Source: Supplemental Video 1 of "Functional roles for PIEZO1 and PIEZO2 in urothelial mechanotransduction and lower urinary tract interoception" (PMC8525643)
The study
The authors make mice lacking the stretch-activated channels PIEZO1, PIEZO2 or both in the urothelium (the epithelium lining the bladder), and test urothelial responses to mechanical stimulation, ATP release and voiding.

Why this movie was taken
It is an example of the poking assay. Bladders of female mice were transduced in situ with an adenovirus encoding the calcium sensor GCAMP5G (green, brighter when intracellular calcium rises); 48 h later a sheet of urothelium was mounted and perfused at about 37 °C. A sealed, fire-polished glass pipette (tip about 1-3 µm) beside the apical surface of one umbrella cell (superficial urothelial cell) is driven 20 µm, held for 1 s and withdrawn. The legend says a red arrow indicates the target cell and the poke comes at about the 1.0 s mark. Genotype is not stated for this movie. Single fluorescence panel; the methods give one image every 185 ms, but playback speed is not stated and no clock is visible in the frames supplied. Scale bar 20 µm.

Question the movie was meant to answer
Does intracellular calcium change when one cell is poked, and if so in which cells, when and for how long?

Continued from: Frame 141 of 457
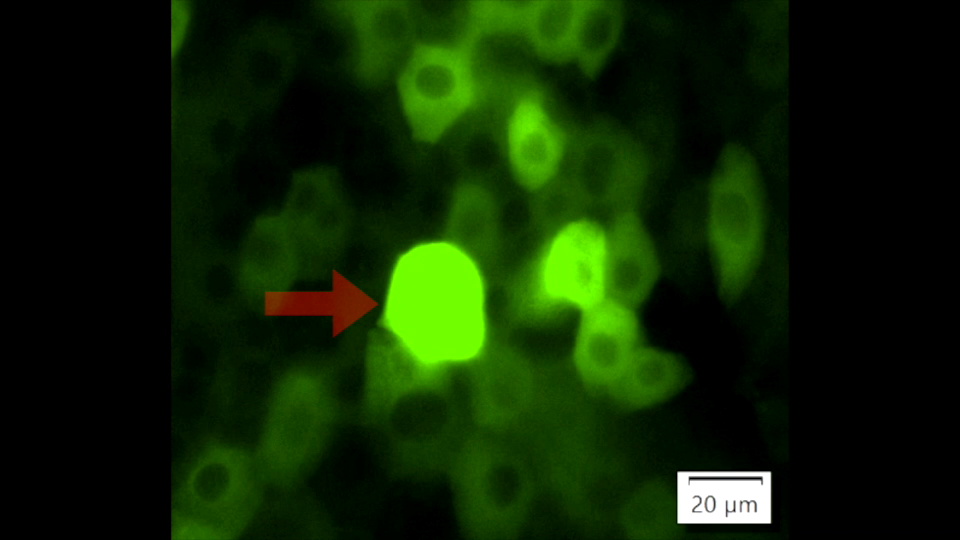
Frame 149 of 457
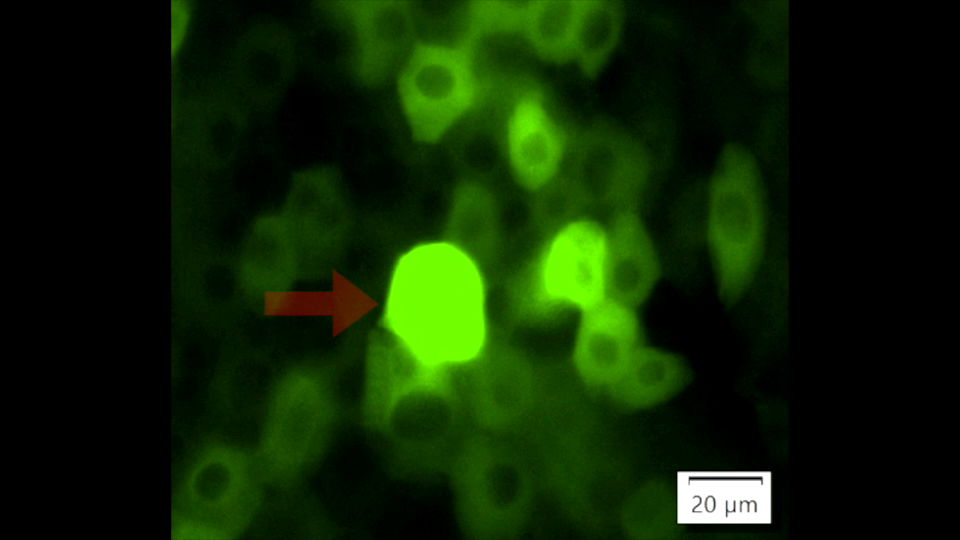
Calcium is spreading deeper into the cell beside the target, and the wave now appears to be wrapping around its nucleus. GCAMP5G brightens slightly in one step and then clearly in a second, first along the shared border and then down both flanks of the dark oval. The far side stays dimmer, so the rise still runs outward from the poked cell. Signal that curves around an unlabelled nucleus strengthens the case for a neighbour over a bleb, and glare alone would not follow that shape. However, the patch nearest the arrow and the area around the oval could belong to two overlapping cells.

If images repeat as inferred, this is roughly 3 s after contact, with fresh advance in each acquired image. Such progress suits messenger entering at the border, probably amplified by store release, although gap junctions and ATP still cannot be separated. The target stays saturated, and the other touching neighbours show no clear rise.

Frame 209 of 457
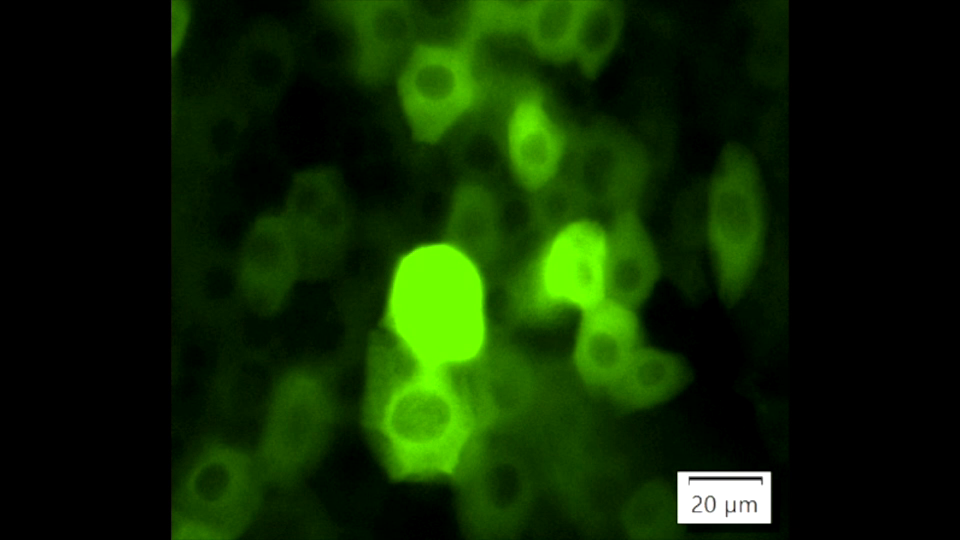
Calcium now floods the neighbouring cell, completing a cell-to-cell relay. GCAMP5G brightens first around the nucleus on the target's side, then reaches the far cytoplasm and fills it to an angular border about 30 µm from the target. That intact cell shape around a nucleus effectively rules out a bleb. At 185 ms per image the crossing took about 1.5 s, near 20 µm/s and typical of calcium waves in other cells, ending a little over 4 s after contact.

The far side becomes about as bright as the cytoplasm flanking the nucleus. Passive diffusion from the border should keep fading with distance, so the cell is probably adding calcium from its own stores. The nucleus brightens too but stays dimmer, through calcium entry or out-of-focus cytoplasm. The patch nearest the arrow's former position stays weaker: a thin flank or a second, overlapping cell.

A very dim cell almost 70 µm away, beside the spindle-shaped labelled cell, also begins to respond. From about 3.5 s its signal roughly doubles, first at the tip facing an unlabelled gap, while its labelled neighbour holds steady. Calcium thus rises far from the target before most nearer labelled cells respond, which hints at a messenger outside the cells, though unlabelled cells could carry it. The target remains saturated.

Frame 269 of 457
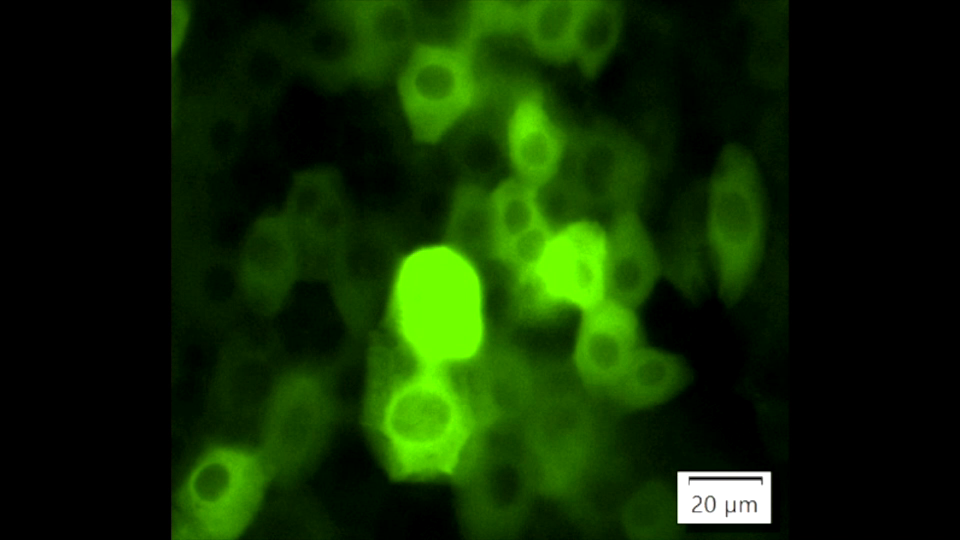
The calcium response is now a multicellular wave: cells not touching the target switch on in turn while the target itself begins to recover. Beside the originally brightest cell, GCAMP5G gradually reveals a previously dim cell with two dark nuclei, about 30 µm from the target's centre. It is probably a binucleate umbrella cell, common in mouse urothelium, though two small cells are possible. A labelled cell about 75 µm away creeps up from a little over 4 s after contact and is rising steeply by about 5.7 s. A dim cell about 50 µm away also brightens, and one beside the target, opposite the pipette's approach, shows a weak, late rise.

The very dim cell almost 70 µm away continues to fill slowly from its tip; it reached half its rise about a second before the binucleate cell, so recruitment is not strictly outward. A labelled cell between the target and the 75 µm responder stays flat. Such skipping favours a diffusible signal such as ATP, with differing receptor sensitivity, but a gap-junction route through unlabelled or deeper cells remains possible.

The target's saturated area recedes about 1-2 µm along one side, probably the first visible calcium clearance, while its first responding neighbour remains high.

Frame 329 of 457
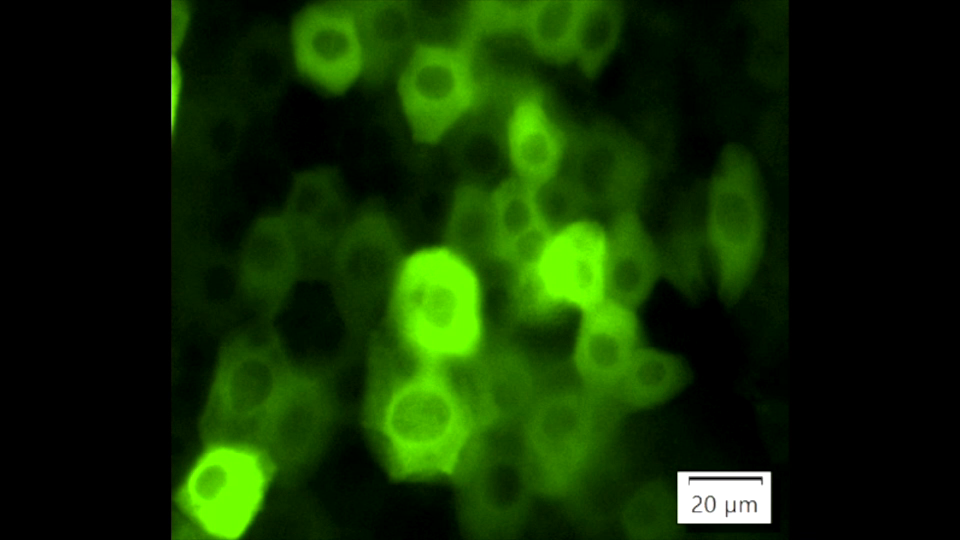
The calcium wave is still recruiting cells at the periphery while the poked cell clears its load. The labelled responder about 75 µm away climbs to saturation, with its nucleus brightening but staying darker. A previously dim cell at a similar distance in another direction then switches on, and one about 90 µm away at the field's edge follows within about half a second, near 6 s after contact. A cell about 55 µm away and the one beside the target opposite the pipette's approach rise over the same period, both weakly.

Arrival times therefore follow distance only loosely: the cell beside the target responds later than one almost 70 µm away, and several closer labelled cells stay silent. A diffusible signal such as ATP still fits, but receptor sensitivity, local release or relay routes must also shape the response, and no single wave speed describes it.

At roughly 7 s after contact, if images come every 185 ms, the target loses GCAMP5G saturation centrally, revealing its nucleus. Calcium pumping is likely; sensor leakage remains possible, but bleaching alone is unlikely because unsaturated, non-responding cells hold steady. The binucleate responder also begins to fade, whereas the first neighbour stays high, showing unequal recovery.

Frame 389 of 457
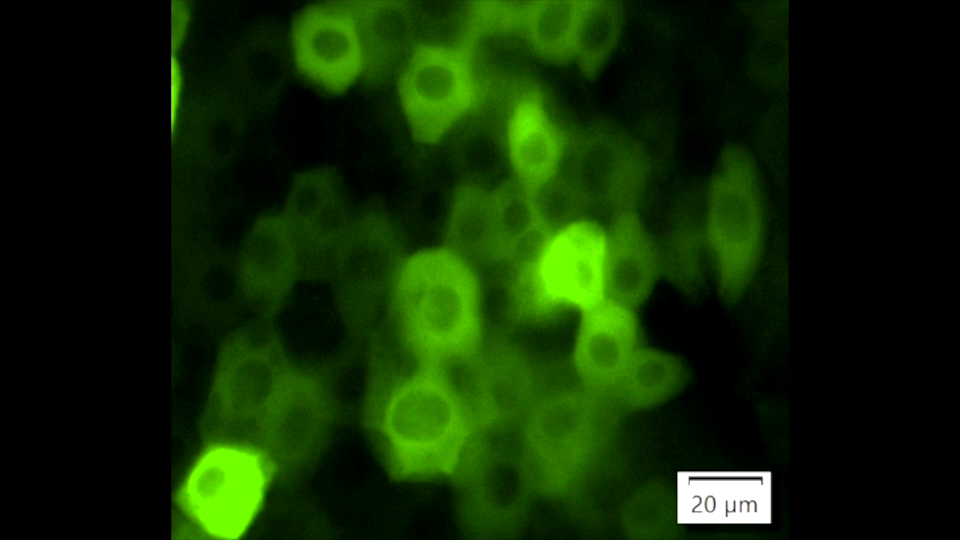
The poked cell is now clearing its calcium quickly, while no new cell visibly joins the wave. Its GCAMP5G signal falls steadily out of saturation within about 1.5 s, reaching a little under 9 s after contact if images come every 185 ms. The upper cytoplasm dims first and the thicker-looking right and lower margins last, and the nucleus stays darker. Pumping out of the cell and back into stores probably now exceeds entry and release. A large, persistent tear should keep calcium high, so the decline makes one unlikely. Sensor loss is also a weak explanation, since the outline is intact and the cell is still brighter than at rest.

Recovery follows each cell's own course. The first neighbour loses about a quarter of its rise, keeping a bright rim around its nucleus, and the binucleate responder still keeps about half of its peak rise. The responder about 75 µm away is still saturated, having switched on later, and in the very dim cell almost 70 µm away calcium is still creeping toward the far end. Such staggered timing suggests that each recruited cell runs its own release and clearance rather than passively mirroring the target.

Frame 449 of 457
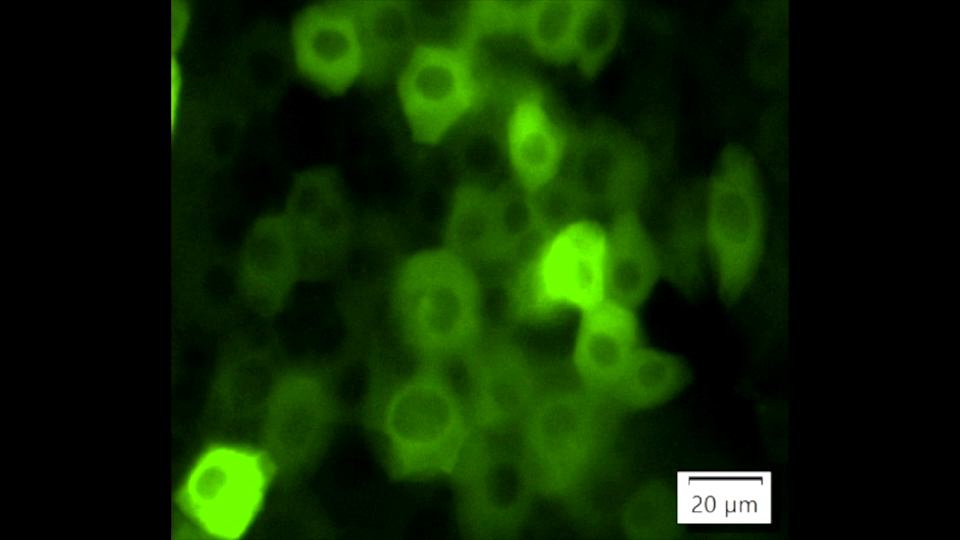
The urothelium is settling back: the poked cell keeps clearing calcium while several recruited cells recover with it. The target's GCAMP5G falls steadily but more gently than before, close to an exponential decline with a time constant of about 1.5 to 2 s, as expected when pumps work on a shrinking load; its nucleus stays darker. By about 10 s after contact, if images come every 185 ms, the response has far outlasted the 1 s push. The continuing recovery within an intact outline further weakens the case for a major tear.

The first neighbour also dims, although its perinuclear rim persists. The weak responder about 55 µm away and the one beside the target fade most of the way to the background. The responder about 75 µm away remains saturated in its cytoplasm, but its saturated area shrinks by about 8% and its nucleus dims slightly, probably the start of its own clearance. The 50 µm responder and the two late peripheral cells keep most of their rise. Non-responding labelled cells hold steady, arguing against bleaching as the cause.

No strong new responder appears, suggesting the wave is ending within this field. ATP and gap junctions remain unseparated, and PIEZO's role needs the knockout comparison.

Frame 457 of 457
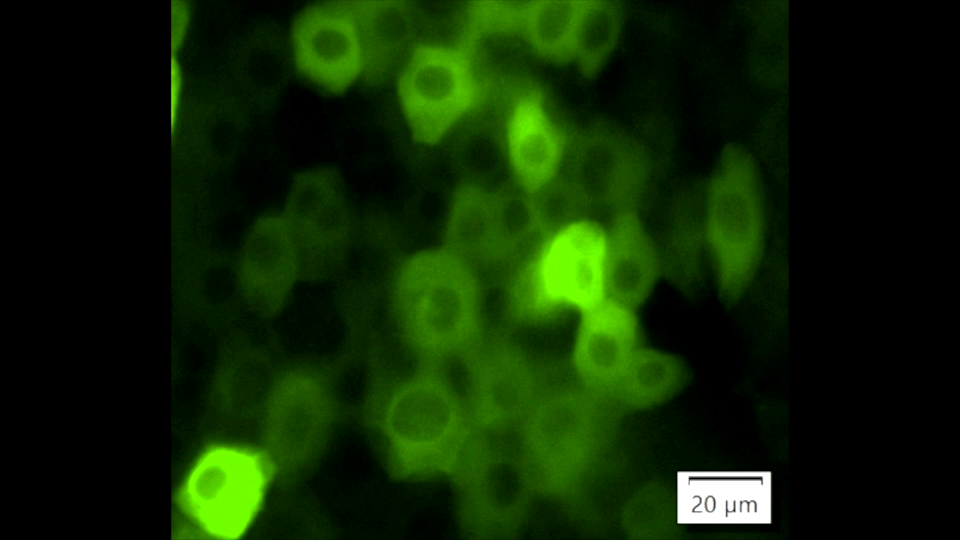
The urothelium does not visibly change over this last interval, which adds only one acquired image. Any further clearance is within flicker: the poked cell keeps its dark nucleus in dimmer cytoplasm, the first neighbour keeps its perinuclear rim, and no new cell brightens. The responder about 75 µm away is still saturated in its cytoplasm, so it is far from recovered when the record ends, about 10.4 s after contact if images come every 185 ms. The target itself is still about 30-40% brighter than before the poke, so its full return to rest is not recorded.

Taken together, one poke raised calcium in the target within a few hundred milliseconds, in an adjoining cell from about 1.7 s, in a dim cell almost 70 µm away from about 3.5 s, and in selected cells up to 90 µm away by a little over 6 s. The target's early rise fits mechanical entry. The later recruitment, patchy and only loosely ordered by distance, fits a released messenger such as ATP, probably with store release in each cell. In human urothelial cell cultures an ATP scavenger confines such a wave to the poked cell's immediate neighbours [PMC4149561], and isolated mouse urothelial cells answer ATP largely from stores [PMC6834637]. Neither PIEZO channels nor ATP is tested here; knockouts, purinergic blockers and gap-junction blockers would be needed.

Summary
The urothelium converts a push on one cell into a calcium signal that selected other cells later share. Times assume 185 ms per acquired image; each is shown for 7.5 frames, with contact at frame 37 and the pipette gone by frame 82, or 1.1 s later, which fits the stated 1 s hold. The poked cell, quiet before contact, filled with calcium within a few hundred milliseconds, probably through mechanically opened channels, perhaps with store release; a small tear remains possible. It stayed saturated well beyond withdrawal. A weakly labelled neighbour began responding at about 1.7 s, and its rise crossed around the nucleus to the far border by about 4 s. A very dim cell almost 70 µm away began at about 3.5 s, and scattered cells up to 90 µm away joined between about 4 and 6.5 s, only loosely in order of distance, while others stayed silent. This fits a diffusible messenger such as ATP acting on cells of unequal sensitivity, though gap junctions could contribute. The target cleared calcium visibly from about 6 s, probably by pumping, with a time constant of about 1.5 to 2 s, and was still about 30-40% brighter than at rest when the record ended at 10.4 s. Another responder, about 75 µm away, was still saturated.

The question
Yes: poking raises calcium, and the movie answers "which cells and when" fairly clearly. The target rises first (frames 37-44), then an adjoining cell (104-209), a very dim cell almost 70 µm away (from about 179), and other selected cells (about 210-329). "How long" is answered only partly. The target's response lasts more than 10 s and is not quite over at frame 457; the legend gives about 13 s, which its rate of decline could roughly reach, but that return is not recorded on this clock. Saturation hides peaks and the start of decline, unlabelled cells cannot report, and the seconds depend on the stated image interval. One movie of unstated genotype cannot show PIEZO dependence.

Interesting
1. Responders are patchy: cells that were dim at rest switch on strongly, while several brighter cells nearer the target show no clear rise. A dim cell beside the target responds late and weakly, at about 5-6 s, whereas one almost 70 µm away has half-risen by about 4 s. Responders may differ in layer, receptors or sensor buffering, and perfusion flow could bias the spread. The pattern is clear, the cause uncertain. Layer markers combined with uniform ATP application would test it, with apyrase or P2 blockers against gap-junction blockers to separate the routes.

2. Distant cells recover independently: one about 75 µm away stays saturated, with only slight shrinkage of its saturated area, after the target has largely cleared. This could mean regenerative store release in each cell, or simply its later start. Moderate confidence; saturation limits it. Store depletion with thapsigargin and a lower-affinity sensor would help.

3. A bright perinuclear rim persists in the first neighbour (frames 209-457). It could mark calcium release from stores around the nucleus, or just sensor distribution or thicker cytoplasm. Low confidence. A store-targeted calcium sensor, a calcium-insensitive cytoplasmic label and confocal sections would decide.

